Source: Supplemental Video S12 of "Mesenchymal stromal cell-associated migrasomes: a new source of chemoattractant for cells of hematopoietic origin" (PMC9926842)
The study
The authors culture primary mesenchymal stromal cells (MSCs) from human bone marrow and examine migrasomes, vesicle-containing structures up to about 3 µm that grow on retraction fibers, the thin strands left when a cell migrates or retracts its membrane. They test whether and how these affect cells of hematopoietic origin.

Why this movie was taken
It is part of the co-culture experiments. Primary human CD34+ hematopoietic stem and progenitor cells, isolated from mobilized peripheral blood of healthy donors, were added to sub-confluent MSCs on a fibronectin-coated surface. No drug treatment is mentioned for this movie. It is a single-panel phase-contrast time-lapse without fluorescent markers; according to the caption, red asterisks mark MSC-associated migrasomes. The methods give 15-min intervals and a 20x objective. The printed clock runs from 0 to 465 min. Scale bar 50 µm.

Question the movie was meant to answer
How do the CD34+ cells move and behave around MSC-associated migrasomes, and what, if anything, happens to the migrasomes when the cells meet them?

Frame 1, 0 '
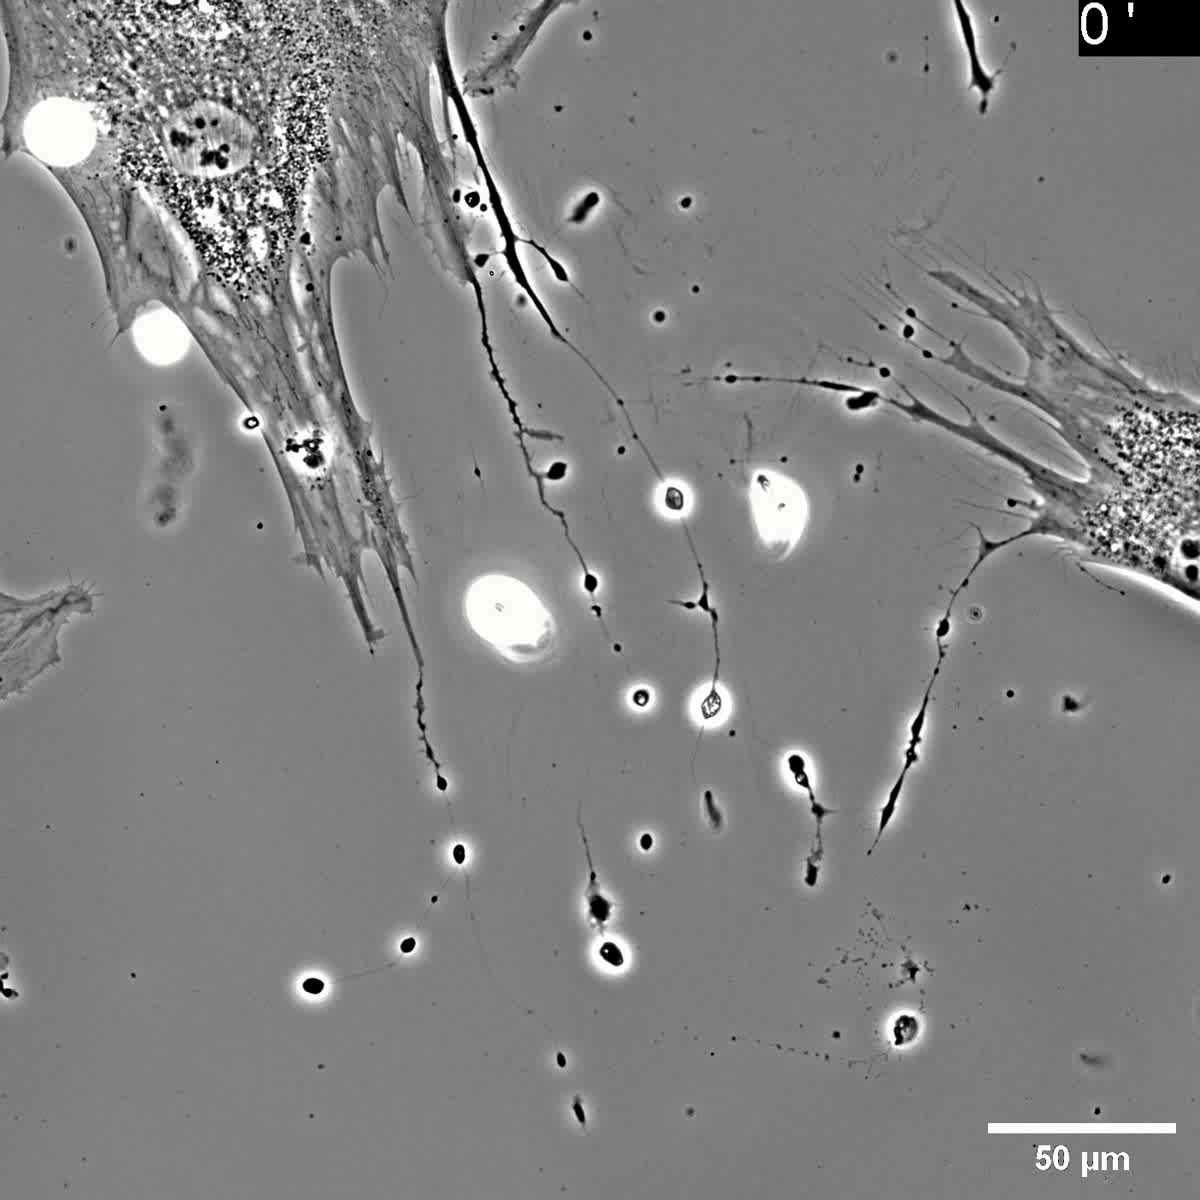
Two bone marrow stromal cells have pulled away from shared ground, leaving behind the structures the blood progenitors will now encounter. Each MSC is flat and well spread on fibronectin, with organelle-rich granular cytoplasm around its centre; the nucleus and its nucleoli are clear in the larger cell. Their tapering, beaded processes thin into retraction fibers, drawn out where integrin-anchored membrane stays attached as the cell body withdraws. In other cells, migrasomes grow on such fibers as tetraspanin- and cholesterol-rich membrane swells and collects vesicles. Here the fibers carry dark or haloed swellings, two of them with internal texture on one long strand, consistent with vesicle-filled migrasomes. Some exceed the usual 3 µm, so a few may be larger cell fragments, and several bodies already look detached from their parent cell.

The strongly refractile, compact cells are probably the CD34+ progenitors. Two sit against the larger MSC's edge, where stromal adhesion could hold them. Two lie in the gap among the fibers, and their elongated, asymmetric outlines suggest polarised, migrating cells, though one frame cannot show movement. Neither clearly holds a migrasome yet. The co-culture will test whether progenitors ignore these structures, probe them, drag them off or engulf them.

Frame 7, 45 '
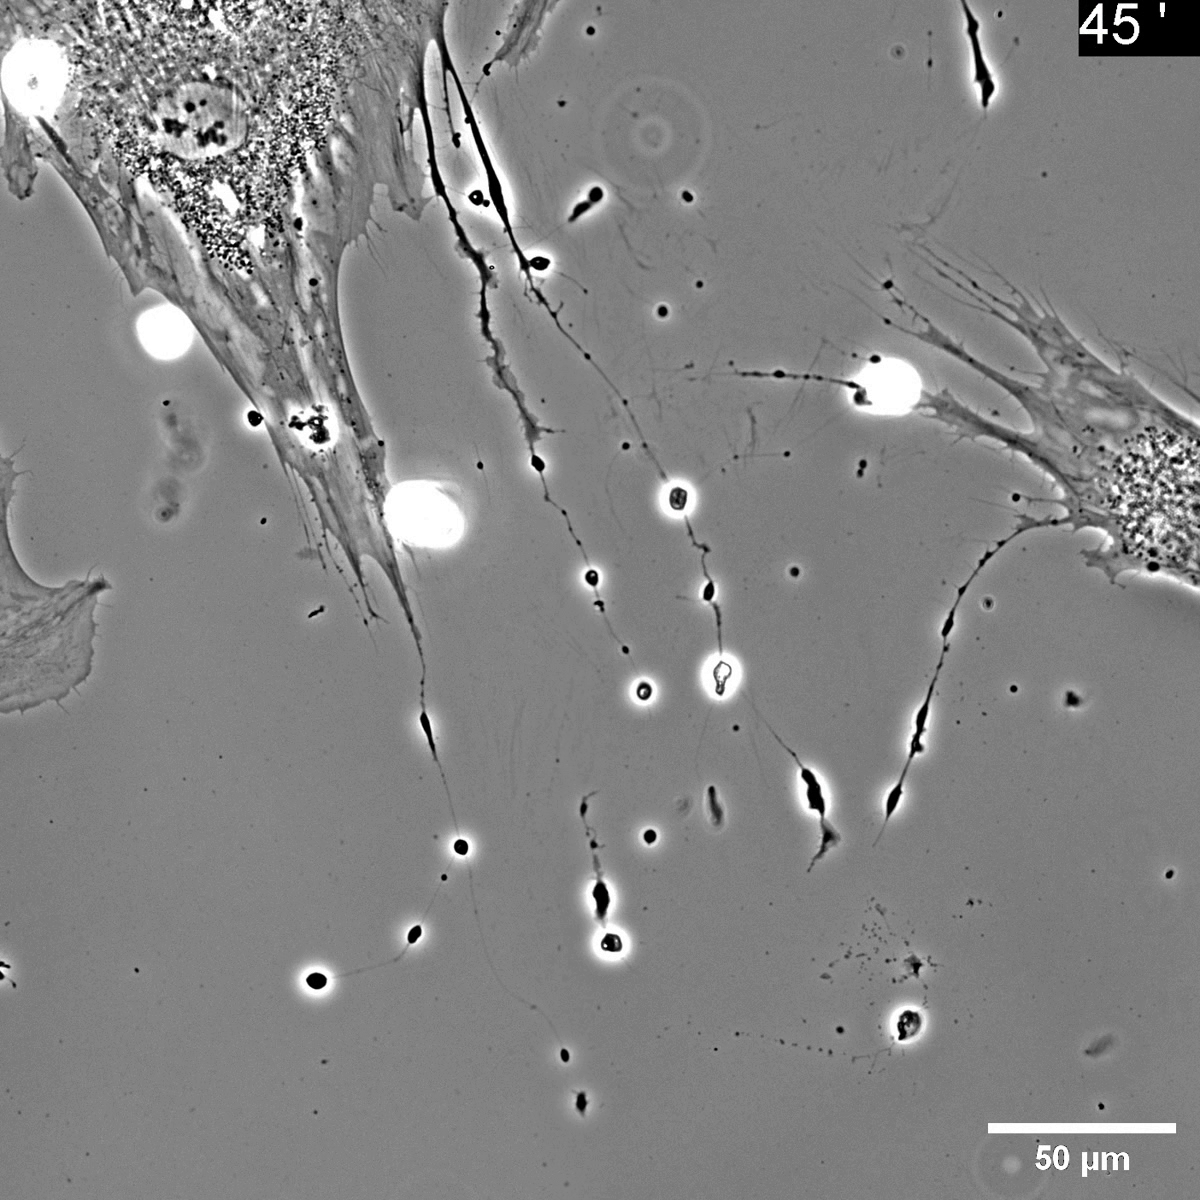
Both progenitors in the gap are actively crawling, and each has now reached stromal membrane, confirming the migration guessed from their outlines. One drifts slowly, then docks on the larger MSC's tapering process. The other wanders away, turns back and covers roughly 48 µm in the last 15 min, about 3 µm/min, consistent with fast, weakly adhesive amoeboid motility. It stops over the swelling on the second MSC's process, whose dark material shows at the cell's edge; contact is clear, uptake is not. A dark body it carried at 30 min may have been left behind, since a new particle lies near that spot.

The larger MSC withdraws the lamella beside its long strands, probably by actomyosin contraction. Along these strands, a branched swelling compacts and the textured terminal body changes shape, so these structures are still being remodelled. Most other swellings stay anchored. The two edge-bound progenitors remain attached, one shifting slightly along the margin.

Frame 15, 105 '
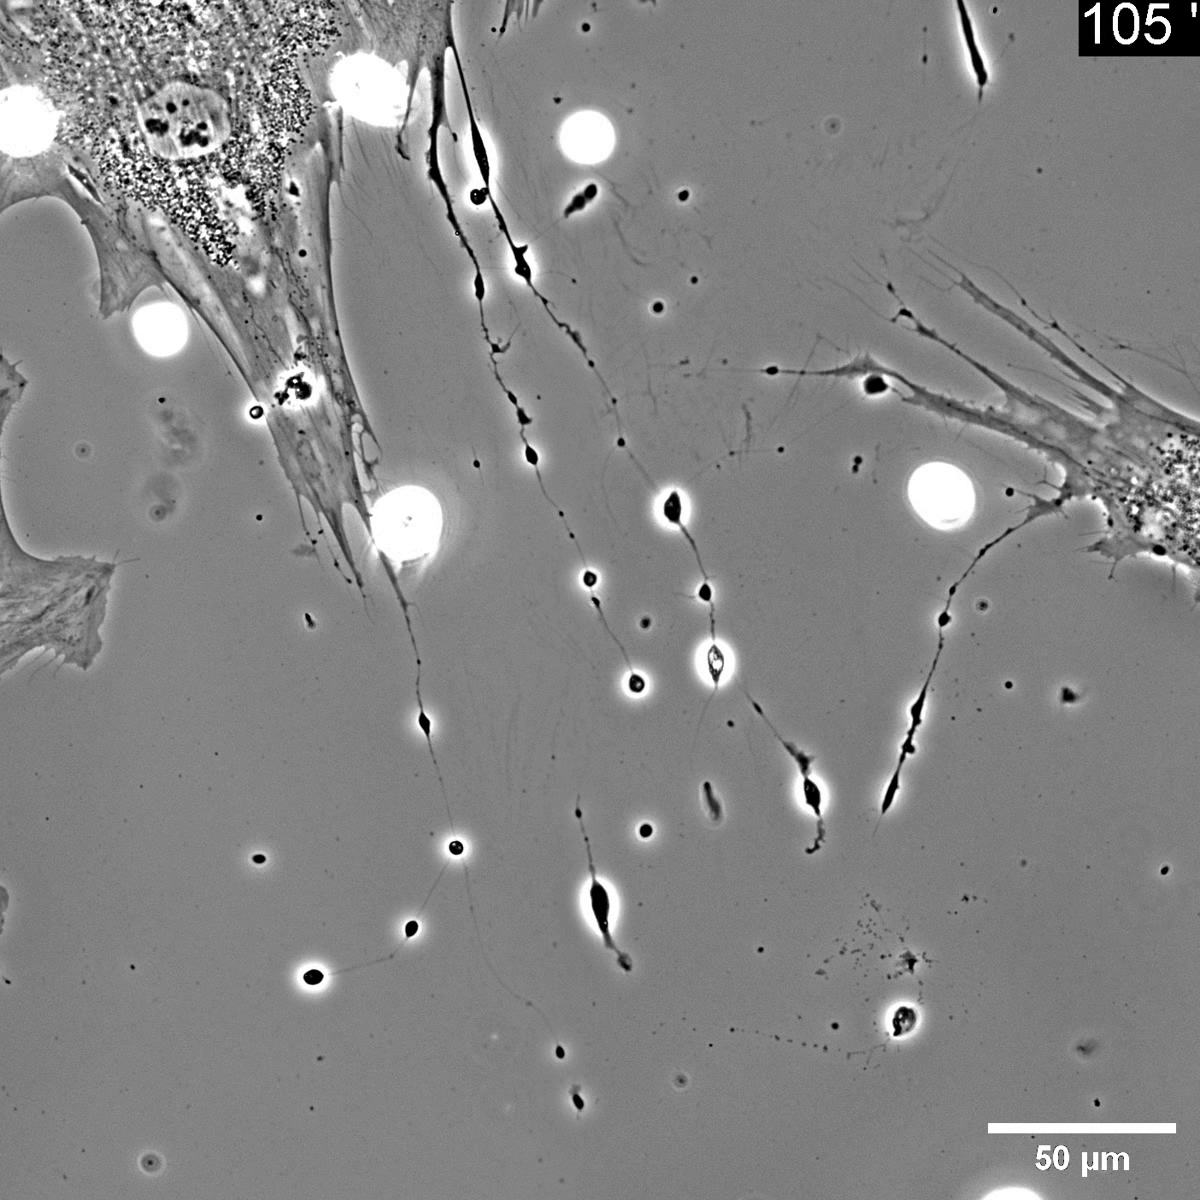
The progenitor that had stopped on the second MSC's process stays through 75 min, then leaves by 90 min and rounds up in the gap between that cell's processes. A dark swelling remains on the process where it sat, which argues against wholesale engulfment or dragging off, though uptake of small pieces would be invisible here. The progenitor on the larger MSC's process stays docked and rounds up, probably held by stromal adhesion. New progenitors crawl in, elongated with a rear projection resembling a uropod; one reaches the bases of the long strands by 90 min, and at 105 min a progenitor sits on the nearby MSC margin.

MSC-derived membrane keeps remodelling without visible progenitor contact. A side swelling is drawn into its strand, a textured swelling becomes a dark spindle, and a detached two-part fragment becomes a single spindle with a tail. Membrane tension or residual actomyosin could drive this, so shape change alone is not evidence of progenitor action. The second MSC's body meanwhile withdraws, lengthening its exposed fibers.

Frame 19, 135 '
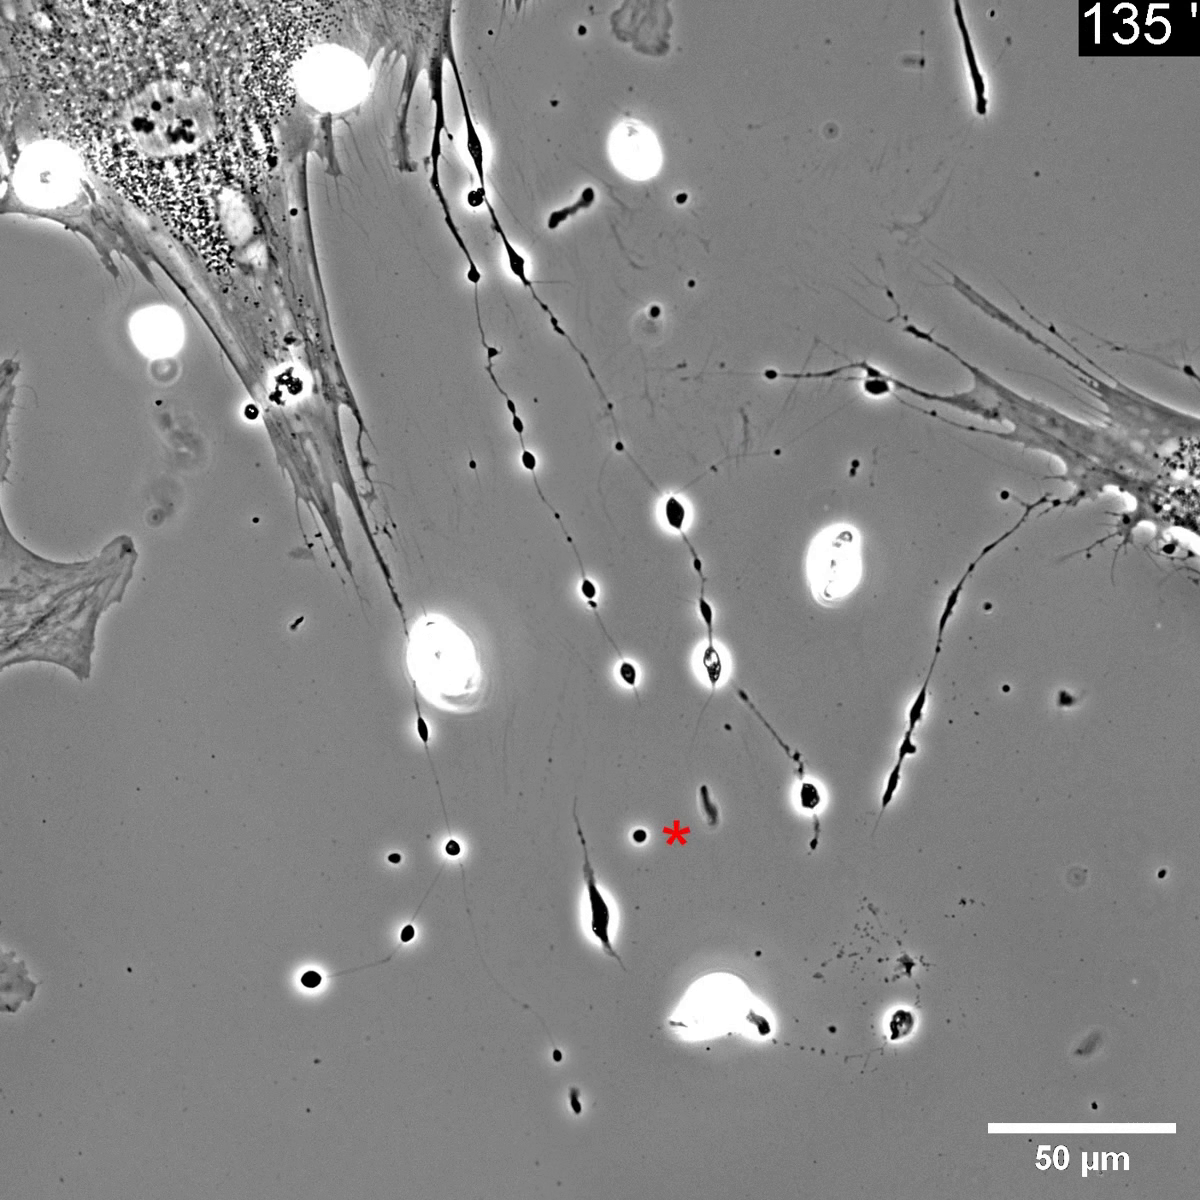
The progenitors are now using the ground between the stromal cells freely, and adhesion to the MSC looks temporary. The one held on the larger MSC's process slides about 32 µm along it onto the thinner fiber by 120 min, then nearly stops just short of a swelling, which stays anchored. It probably pulls weakly on the membrane or runs alongside it. The rounded progenitor near the second MSC repolarises and crawls toward the long strands.

A progenitor entering the field, probably the same cell in both frames, covers about 56 µm between 120 and 135 min. Its dark projection trails, supporting a uropod. It stops at the end of a line of membrane remnants, still about 40 µm from the marked, isolated migrasome, which is intact and untouched.

A loose dark body also travels about 36 µm with no cell visibly touching it, so displacement alone does not prove transport by progenitors. The spindle fragment meanwhile absorbs its terminal bulb, again without contact.

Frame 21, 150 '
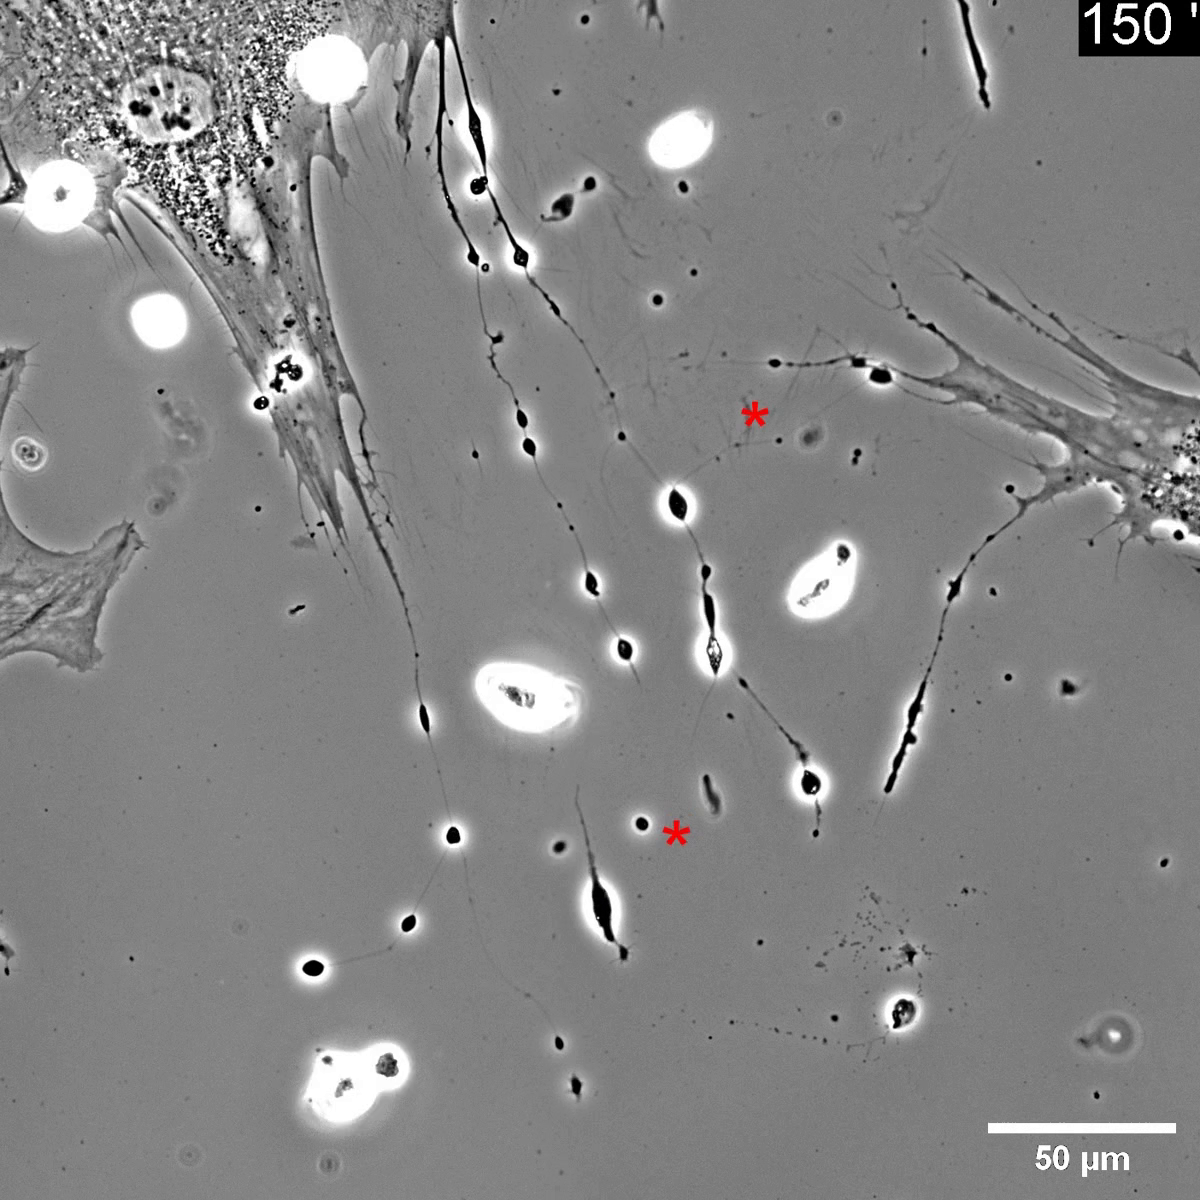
Progenitor attachment to MSC membrane is proving reversible. The cell held on the larger MSC's fiber has let go and crawled about 25 µm away, elongating as it leaves. The swelling just ahead of it stays on an unbent fiber, so contact here was transient, with no visible tearing or removal. The progenitor near the second MSC shifts only slightly but stretches out, its knobbed end probably a uropod. It does not touch the newly marked side branch with its small swellings.

The progenitor at the line of remnants has gone. A similar cell with a rounded protrusion now lies about 100 µm away; if it is the same cell, it averaged over 6 µm/min, but a newcomer is possible. The isolated marked migrasome remains intact.

Without visible contact, the spindle fragment's thin lower tail shortens into a spiky knob, and a two-part fragment partly flattens. Residual actin could drive these shape changes, so its earlier bulb loss was not a final state.

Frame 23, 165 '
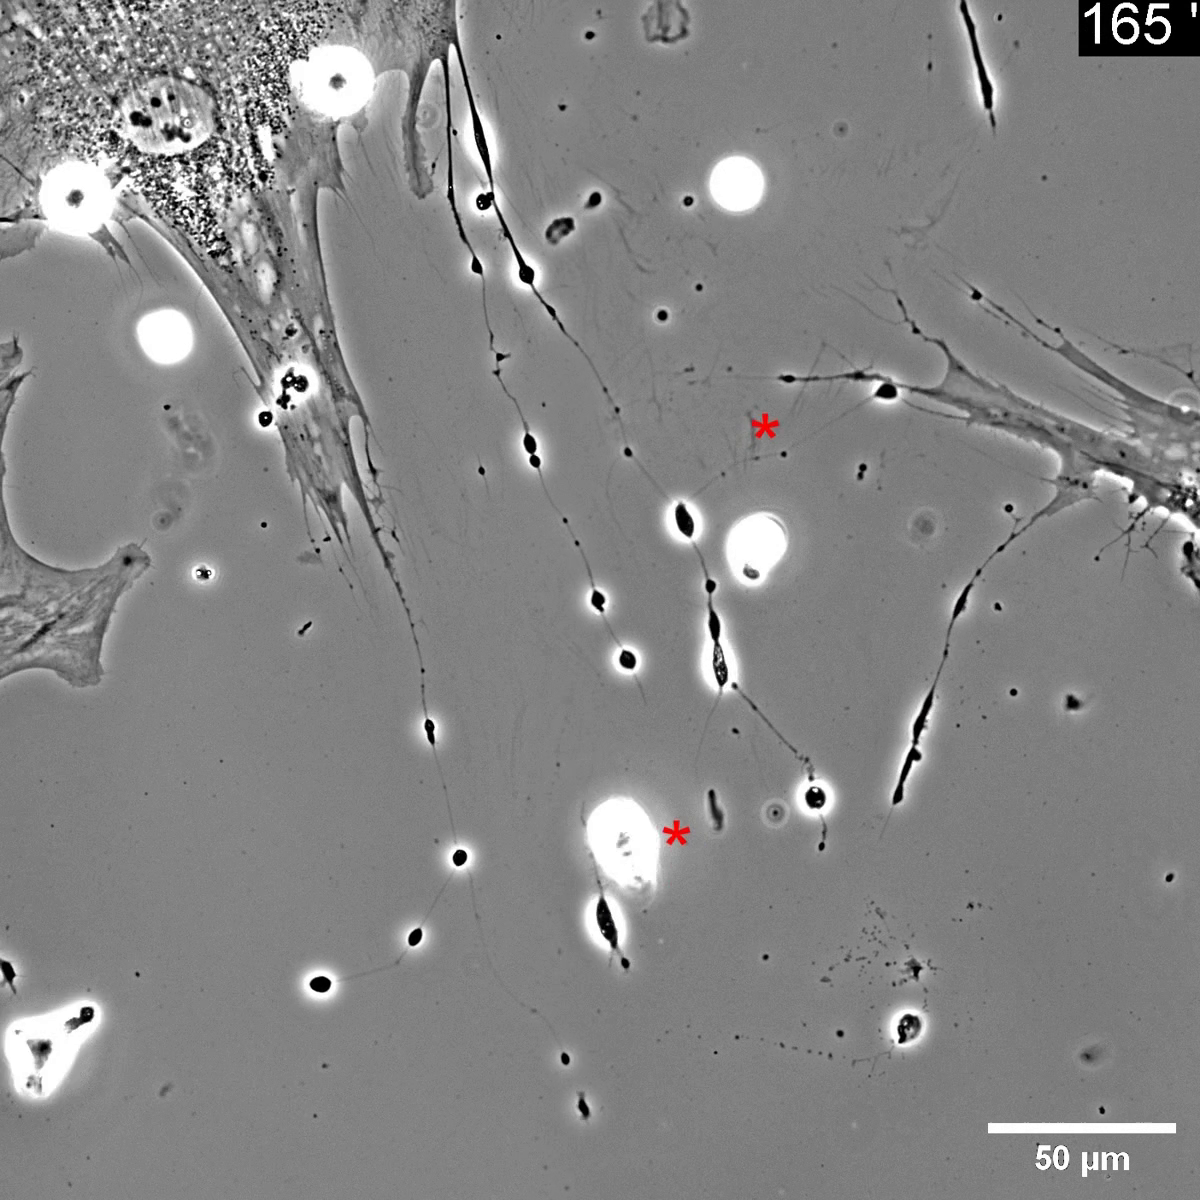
A progenitor has now reached the isolated marked migrasome. The cell that let go of the MSC's fiber by 150 min crawls on about 40 µm, roughly 3 µm/min, and settles over the migrasome's site, hiding it. The migrasome could be underneath, pressed against the cell or inside it, and the cell's bright halo masks its edge, so this is contact or overlap rather than proven uptake. The loose body seen drifting toward this spot has probably floated past, because a similar, slightly defocused body now lies nearly 60 µm farther on, beyond the cell. The adjacent spindle fragment stays put.

The progenitor near the second MSC rounds up about 23 µm closer to a large swelling on the long strand, still short of the marked branch. On that branch the middle of the small swellings slides about 4 µm outward along its fiber with no cell touching it. The cell with the rounded protrusion probably crosses another 85 µm, protrusion trailing, which supports both the fast speed and the uropod.

Elsewhere on the long strands, two swellings draw closer together and the textured body elongates without visible contact, so membrane remodelling continues independently.

